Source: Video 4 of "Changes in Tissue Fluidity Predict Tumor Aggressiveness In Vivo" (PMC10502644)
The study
The authors combine magnetic resonance elastography data from patients, measurements on collagen gels, and live microscopy of pieces of human tumour to ask how cells and their surroundings relate to tissue mechanics.

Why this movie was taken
It is one of four live recordings of different regions of the same tumour, a stage 2 invasive ductal breast carcinoma from a 48-year-old woman. Millimetre-sized pieces were cut by scalpel, kept in culture medium and imaged in 3D on a spinning disc confocal microscope. Red is a vital DNA stain (SPY650-DNA, nuclei); green is a vital F-actin stain (SPY555-Actin). No drug treatment is described. Single panel. The methods give one image stack every 10 min over 12 h; the exact duration of this movie is not known and no clock is printed. Scale bar 50 µm. Which region is shown is unsure, as the description available does not cover this video, so structures in the frames are not named here.

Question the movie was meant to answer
Do cells in this piece of tumour change position over time, and does this differ between parts of the field?

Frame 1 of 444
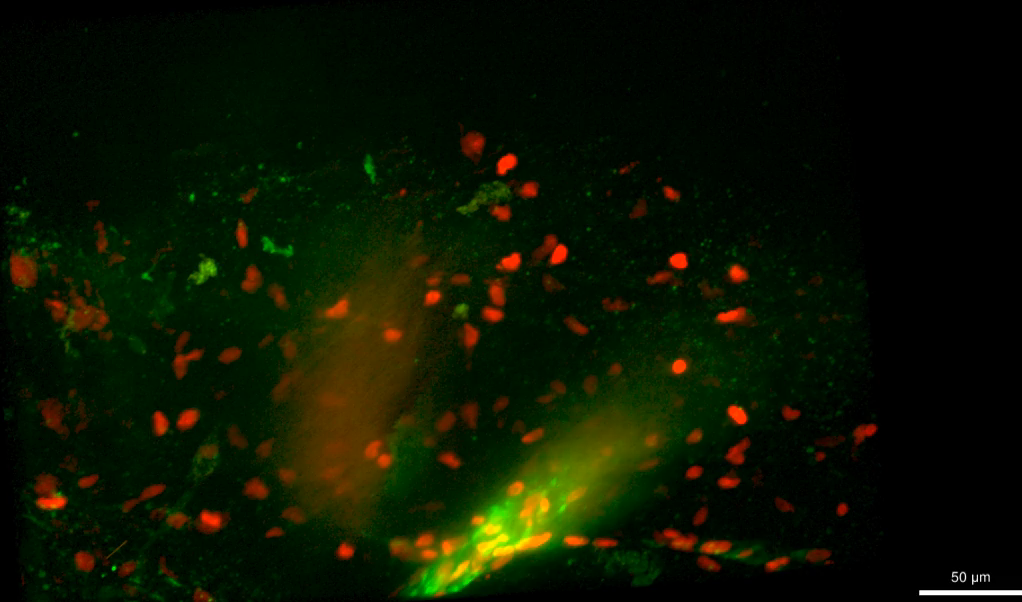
This is a living piece of invasive ductal breast carcinoma, in which carcinoma cells share the tissue with fibroblasts, immune cells and vessels inside a collagen-rich matrix. Neither dye stains that matrix, so the dark space between nuclei is probably mostly stroma. Cells in such tissue can move by polymerising F-actin at the front and contracting actomyosin behind, but crowding, adhesion and narrow matrix pores can hold them in place, and the nucleus is usually the hardest part to squeeze through. The recording asks which cells change position, and whether crowded and sparse areas differ.

At the start, the tissue is clearly uneven. Most nuclei lie singly or in small groups, round to elongated, with little F-actin resolved around them. One exception lies on the left, where a spindle-like cell shows an F-actin-outlined body with its nucleus and a thin process tens of micrometres long, a shape typical of a fibroblast, though nothing here proves its type. In contrast, one oblique cord packs elongated nuclei, roughly aligned with its axis, into dense F-actin, which suggests cohesive or contractile cells: a tumour strand or a vessel wall are both possible. A thin file of nuclei runs beside it, perhaps along a vessel or matrix fibre. The hazy band elsewhere is probably out-of-focus light from deeper tissue. Irregular actin-positive fragments without clear nuclei may be remnants of cut cells. One frame cannot show who is moving.

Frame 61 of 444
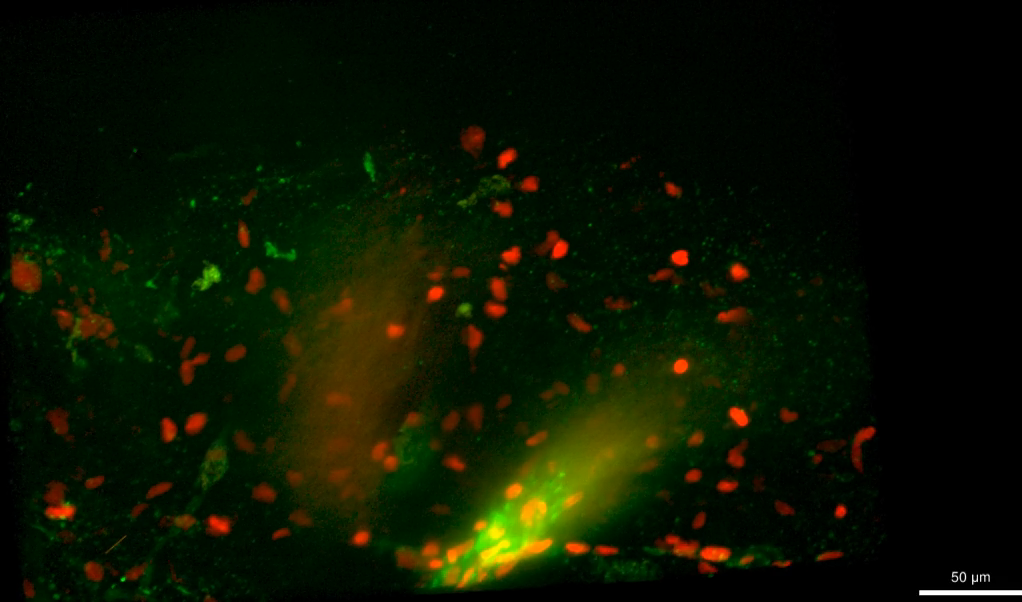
The tissue mostly holds its cells in place. Nuclei in the upper centre and right keep the same neighbours and shift at most a few micrometres. On the left, nuclei and the anucleate actin-positive fragments shift together by about 4 µm and toward the cord. Since fragments cannot crawl, this is probably passive: the piece turning slightly, or its matrix relaxing.

The clearest individual move comes early. A compact nucleus near the lower end of the cord hops about 8 µm, obliquely toward the cord, in a single image step while its neighbours shift only about 1 µm, and then it stays put. A cell slipping through a gap or a local release of tension could do this. In the cord, one nucleus becomes more prominent and rounded, but cord nuclei slip past one another no more than stromal ones do, so it is more likely coming into clearer view than rearranging. The thin file keeps its order, and its far end looks narrower only where the edge of the imaged volume cuts across it.

At the right margin, a second, elongated nucleus brightens below one already present, so that together they look like a single curved nucleus. A faint trace lay there from the start, so it is probably entering the imaged depth rather than being squeezed.

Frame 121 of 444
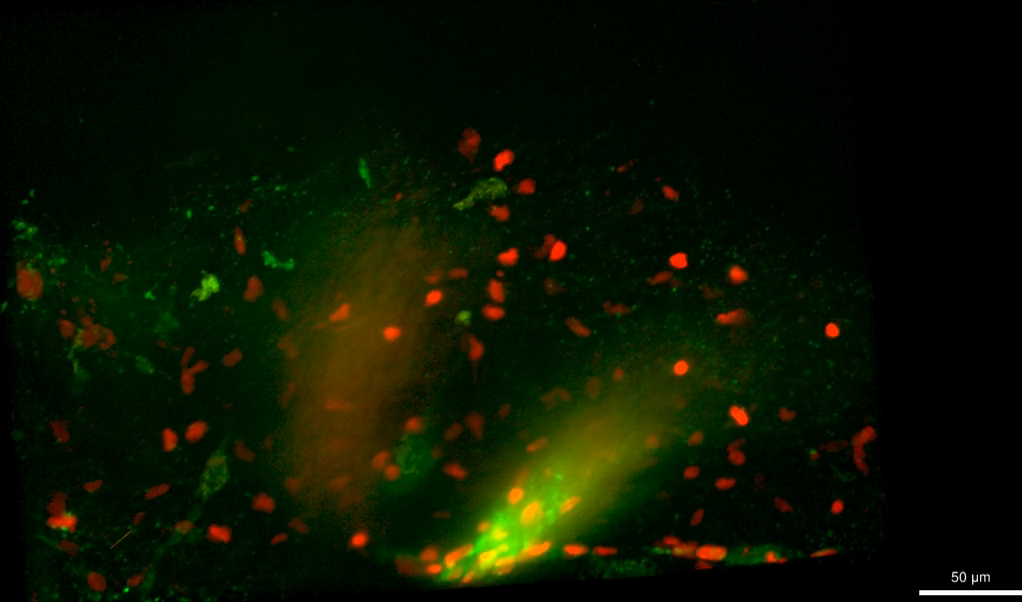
The tissue still keeps most cells in place, but one cell now seems to arrive from outside. Late in the interval a small nuclear signal appears at the right edge of the imaged volume. One image later a compact, round nucleus lies about 23 µm further in, where none was visible before, while the specks and faint nuclei around it neither move nor sharpen. If both are the same cell and images are 10 min apart, it moved at least 2 µm/min. That suits a lymphocyte: CD8 T cells in slices of human ovarian and lung tumours average about 3–7 µm/min (PMC4600956). A loose cell drifting in the medium and settling on the piece would also fit.

On the left, another compact nuclear signal shows beside an actin-positive fragment in a single image and is gone in the next, perhaps a second passing cell.

Nuclei and anucleate fragments on the left drift together by about 4–5 µm over several steps while the far right barely moves, which fits a small rotation of the piece better than local matrix relaxation. Between the hazy band and the cord, a wedge-shaped nucleus starts to slide about 5 µm in the direction of its thin taper, although nuclei just above it move only 1–2 µm. Cord nuclei keep their places. The overlapping nuclei at the right margin also stay together.

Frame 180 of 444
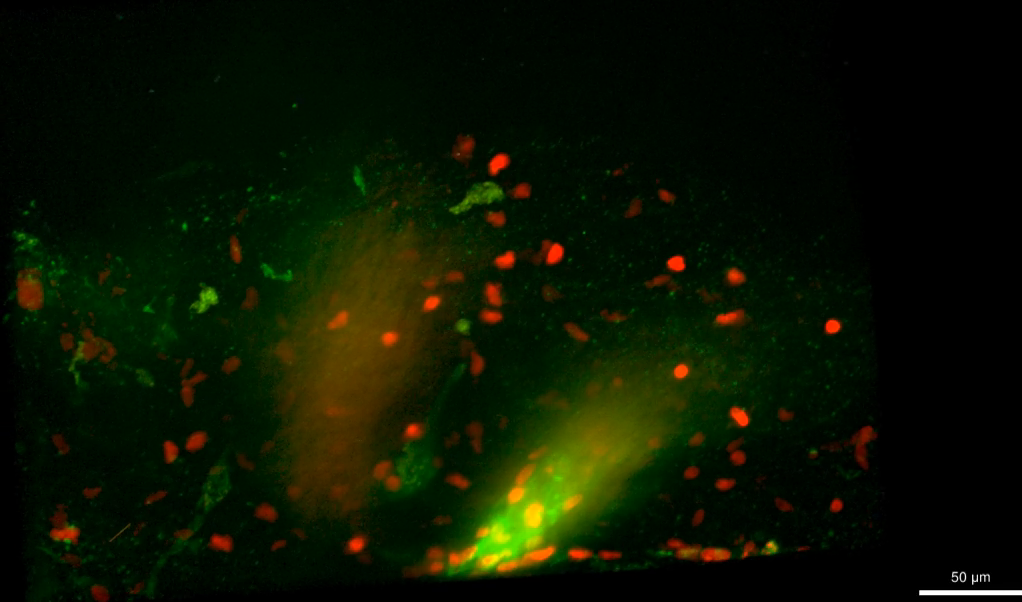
One cell beside the hazy band now shows a long, thin F-actin process, about 40 µm long and pointing away from the cord. It brightens gradually along its length and ends in a brighter tip. A stromal cell such as a fibroblast could be extending it. However, a trace of nearly its whole length shows early, and the nucleus beside the cell body brightens too, so the cell may instead be tilting into focus.

A probably motile cell shows on the left for three successive images. Its nucleus appears beside a stationary one, first two-lobed, then flattened, then rounder and a few micrometres away, and is almost gone in the next. The nucleus and actin fragment next to it hold still, so a depth shift explains this poorly, while shape changes of this kind suit an immune cell squeezing through. Another compact nucleus shows for one image at the right margin. The round nucleus that arrived near there stays where it stopped.

At the far end of the thin file, spread F-actin gives way to a compact, bright ball about 6 µm wide with irregular DNA pieces beside it, perhaps a cell rounding up and dying, although the volume's edge cuts close by.

Elsewhere the cells stay caged. The left side moves down together by about 6 µm and the right hardly at all, a turn of roughly 1°. The wedge-shaped nucleus slides another 6 µm, past neighbours that stay.

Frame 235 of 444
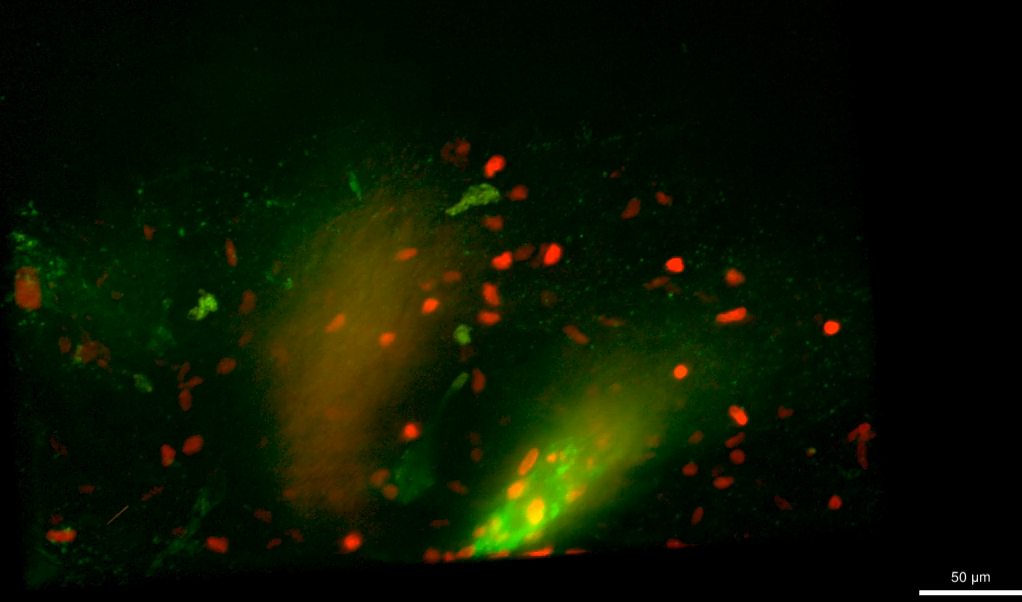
The tissue still cages most of its cells, and many changes here fit a tilt or depth shift of the whole piece. About halfway through the interval, separate nuclei change almost together: an elongated nucleus on the cord's flank, one in the upper part of the hazy band and one in the stroma to the right sharpen without travelling far. Independent crawling would hardly be so synchronised, whereas cells at different depths would shift unequally if the piece tilted.

The gap between the hazy band and the cord behaves differently. The wedge-shaped nucleus near the F-actin process slips about 10 µm, and the anucleate fragment, the tip of the process and nuclei beside its cell body follow in the same direction by about 3–5 µm, while nuclei just above and the left side have nearly stopped. Since a fragment moves too, local sliding of tissue or unequal depth is likely, but the nucleus outruns the rest, so active migration remains possible.

The thin file of nuclei mostly disappears, with the compact actin-bright ball at its end, as the boundary of the imaged volume rises past it, so this loss is not evidence of death or migration.

The long process does not lengthen: its shaft fades while its tip stays brighter, which weakens the earlier idea of active extension. The cord's most prominent nucleus holds its place, and F-actin around others resolves better, so the cord shows no clear new migration.

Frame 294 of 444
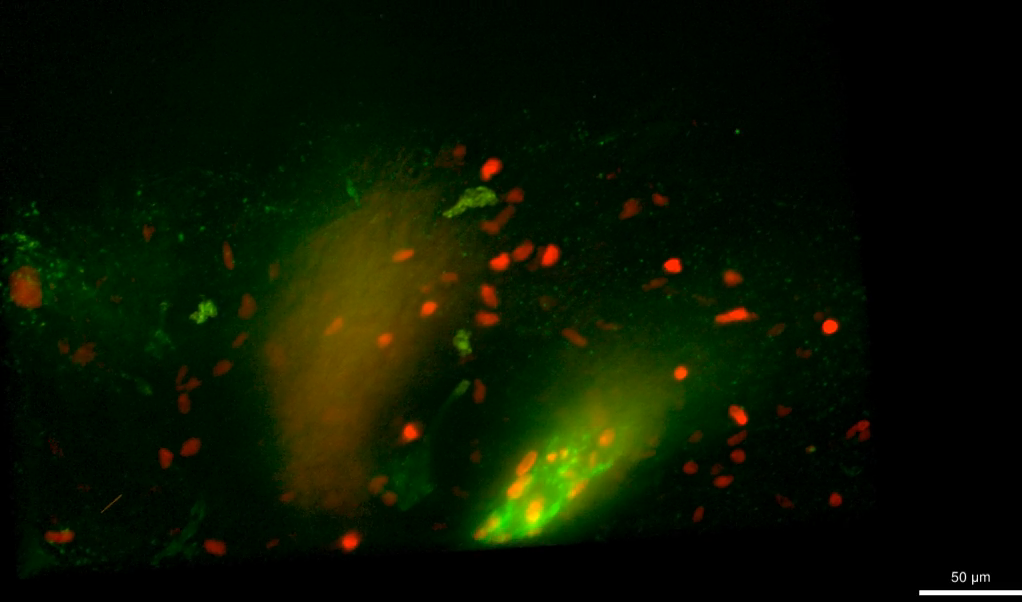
The cells remain caged, and the cord's apparent reorganisation is mostly new nuclei becoming visible. Over the whole interval, a nucleus sharpens gradually toward the cord's upper end and smaller ones brighten along its flank. In parallel, a nucleus in the stromal group above brightens in place, and the last nuclei along the lower boundary disappear. Cells this far apart would hardly act together, so the whole piece is probably drifting slowly in depth. The cord's elongated flank nucleus and its most prominent nucleus keep their relative places through this.

The better-resolved cord shows several nuclei with F-actin packed between them, consistent with a cohesive multicellular structure of still unknown type. The long process neither extends nor retracts. In the gap beside it, the wedge-shaped nucleus, now slimmer, slides another 4–5 µm and the anucleate fragment about 3–4 µm, more slowly than before. Leftmost nuclei and fragments drift together by only about 1 µm, so this local slip is not simply the piece turning. At the right margin, the lower of the overlapping nuclei fades where it lay while the upper ones stay, as expected if it leaves the imaged depth.

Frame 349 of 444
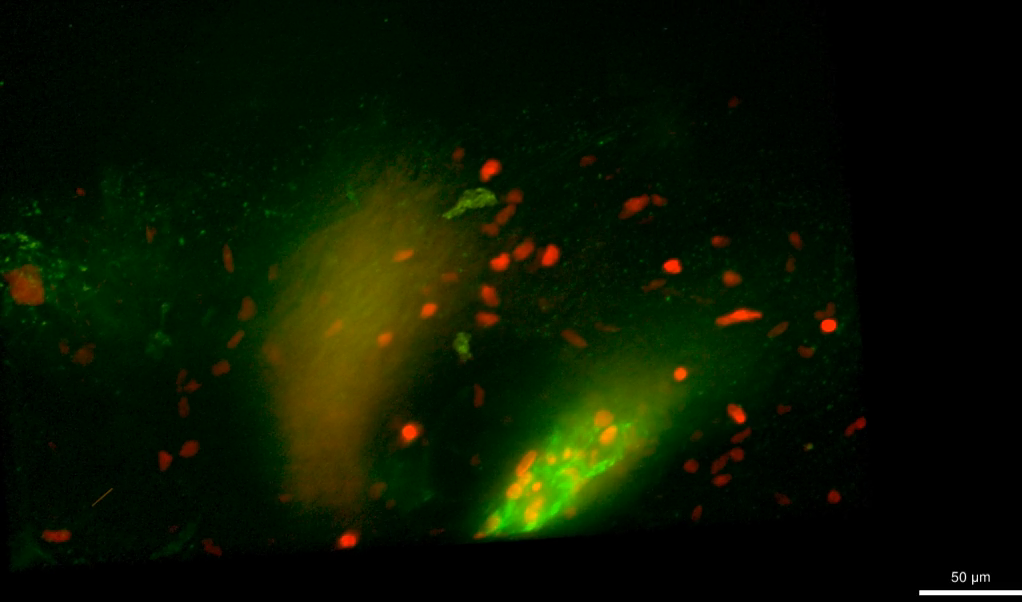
The cells stay caged, and the piece seems to shift in depth mainly in one step right at the start of the interval. Within two or three images, the tip of the long F-actin process loses most of its signal in place, without shortening toward its cell body, an anucleate actin-positive fragment on the left begins to fade where it lies, and separate nuclei in the cord and the right-hand stroma brighten. F-actin in the cord stays bright, so general dye loss does not explain this. Leaving focus fits better than retraction, and further weakens the early idea of an extending fibroblast.

Several nuclei become visible in the right-hand stroma with no visible path of travel, as expected if deeper tissue is coming into view. One elongated nucleus there gains a tapered end in the same step, so an overlapping neighbour coming into view is likelier than deformation.

In the cord, a large, rounded nucleus appears early at the upper end and a small one later beside the most prominent nucleus. The elongated flank nucleus keeps its place, so the cord again reveals more cells, packed among F-actin, rather than clearly rearranging them. The wedge-shaped nucleus in the gap now slows almost to a stop.

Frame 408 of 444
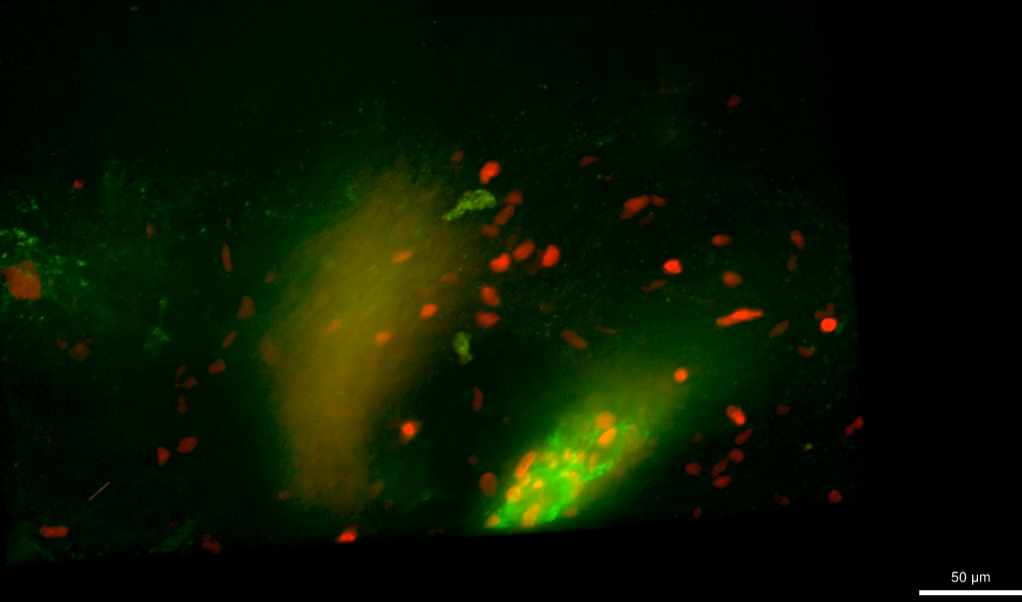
The cells still sit caged, with one possible exception. About midway through the interval, an oval nucleus about 10 µm long appears just outside the cord's lower flank, where none was visible, brightens in place over three or four images and then holds its place. Faint stromal nuclei near it do not brighten at the same time, so a whole-piece depth shift explains it less well than earlier arrivals. A cell could have moved up from deeper tissue or out of the cord. Yet no path is visible, no cord nucleus clearly goes missing, and the gradual fading-in suits slow entry into the imaged depth by a small local tilt.

Leftmost nuclei rise together by about 1–2 µm while those around the cord and to its right sink slightly, reversing the earlier rotation. Such reversible motion suits a piece settling or being repositioned better than steady relaxation of its matrix. In the first half of the interval, the cord's lowest tip, with a small nucleus, passes out of the imaged volume. The cord's other nuclei keep their neighbours amid F-actin, so it shows no internal migration.

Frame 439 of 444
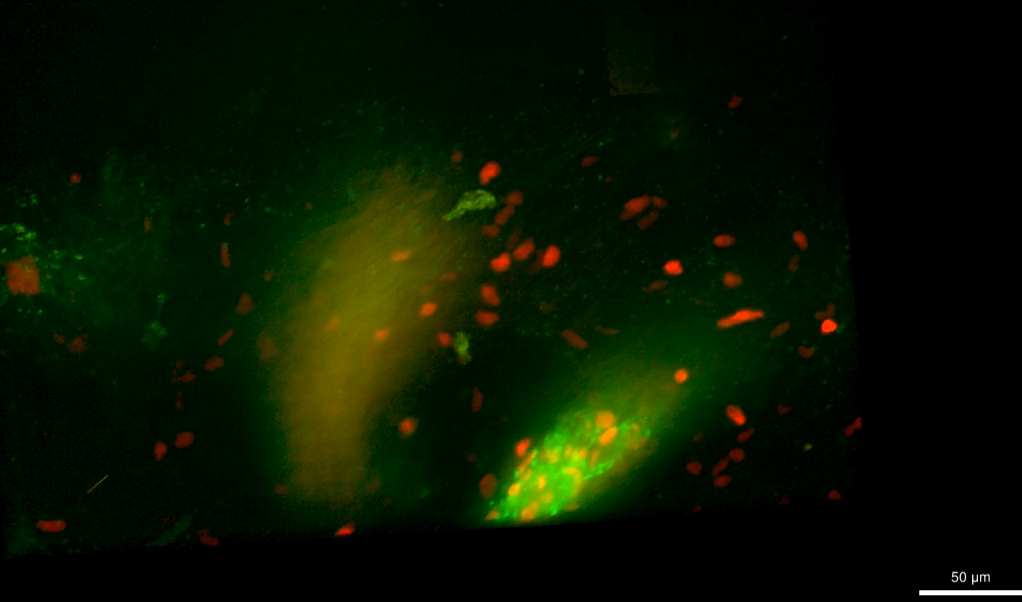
The tissue still cages most of its cells, but more fast-moving cells may be passing through. Two compact nuclei, about 6–8 µm across and about 65 µm apart, appear together in the final image: one beside the actin-positive fragment at the edge of the hazy band, the other over the upper end of the cord's elongated flank nucleus. Earlier in the interval, another compact nucleus shows near the lower boundary in one image only and is gone in the next. Nearby nuclei hold their positions and do not sharpen, which argues against a whole-piece depth shift. Small size and abrupt arrival would suit lymphocytes. At the 3–7 µm/min measured for CD8 T cells in other human tumour slices (PMC4600956), such a cell could cover 30–70 µm between images if these are 10 min apart, so a missing path is no surprise. Loose cells drifting in the medium above the piece would look similar, and one image cannot show whether the last two stay.

Leftmost nuclei rise together by about 2–3 µm while right-hand ones barely move, continuing the reversed rotation. A stromal nucleus below the band dims gradually, so it does not belong to the sudden arrivals. The oval nucleus outside the cord's lower flank stays put, so nothing further supports its being migratory. The cord's other nuclei remain packed amid F-actin without clear rearrangement.

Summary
This living piece of breast carcinoma mostly holds its cells in place. In such tissue, adhesion, crowding and narrow matrix pores can cage cells, but no matrix is stained here, so that cause is a guess. Each image is held for six frames; at the stated 10 min per stack, the 444 frames then span about 12 h. From frames 1 to 235, leftmost nuclei and actin-positive fragments shift together by about 15 µm, while central and right-hand nuclei mostly move only a few micrometres. After about frame 350 the left side partly reverses, which fits the piece rotating, tilting or resettling. Around frames 205 and 295, well-separated nuclei and F-actin structures sharpen or fade together, probably because the piece shifts in depth. The thin file of nuclei is lost as the volume's boundary passes it. The cord reveals more nuclei packed among F-actin but shows no clear migration. Against this still background, a few compact nuclei arrive, change shape or vanish within one to three images, and one wedge-shaped nucleus in the gap between band and cord slides about 28 µm over most of the recording.

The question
The movie answers in large part. Most cells change position only with their neighbours, and the larger shift of the left side is probably passive. Once shared motion is removed, nuclei slip past neighbours by only about 0.5–0.7 µm per 30 min, in the sparse stroma and in the dense cord alike, close to the limit of what can be resolved. In a dense cluster elsewhere in the same tumour (Supplemental Video 1), the same measure gives about 1.7 µm. So this piece behaves as nearly static tissue, and the cord does not stand out as more motile. The exceptions are individual cells: the arrival at the right edge (frames 115–121), the shape-changing nucleus on the left (frames 139–151), single-image nuclei at frames 85, 139, 427 and 439, and the sliding nucleus in the gap. They are too few to show that motility differs between regions, and depth shifts and the moving boundary still hide part of the tissue: about half of the nuclei seen at the start are no longer in view at the end.

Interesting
1. The compact nuclei that come and go within 10–30 min could be lymphocytes moving through caged tissue, or loose cells drifting over its surface. That they move while neighbours hold still is fairly sure, their identity is not; faster stacks with a CD45 or CD3 label and 3D tracking would test it.

2. The wedge-shaped nucleus descends about 28 µm in the direction of its own taper, past nuclei 12–20 µm away that move 1–3 µm. The nearby actin-positive fragment descends about 16 µm and the process beside it about 11 µm. This could be a cell squeezing through the stroma or local sliding of tissue at another depth. A faint DNA signal lies just below the fragment from about frame 180, so it may not be an anucleate remnant. The displacements are fairly sure, the cause is not; a viability dye, a matrix label and actin inhibition would help.

3. The cord keeps nuclei packed in dense F-actin, and both the cord's and the hazy band's F-actin signal rise steadily, the band's nuclear signal too. A change in the depth in view explains this more simply than actin assembly. A cohesive tumour strand and a contractile vessel wall both remain possible; keratin, CD31 and smooth-muscle actin staining, plus myosin inhibition with drift-corrected imaging, would distinguish these.

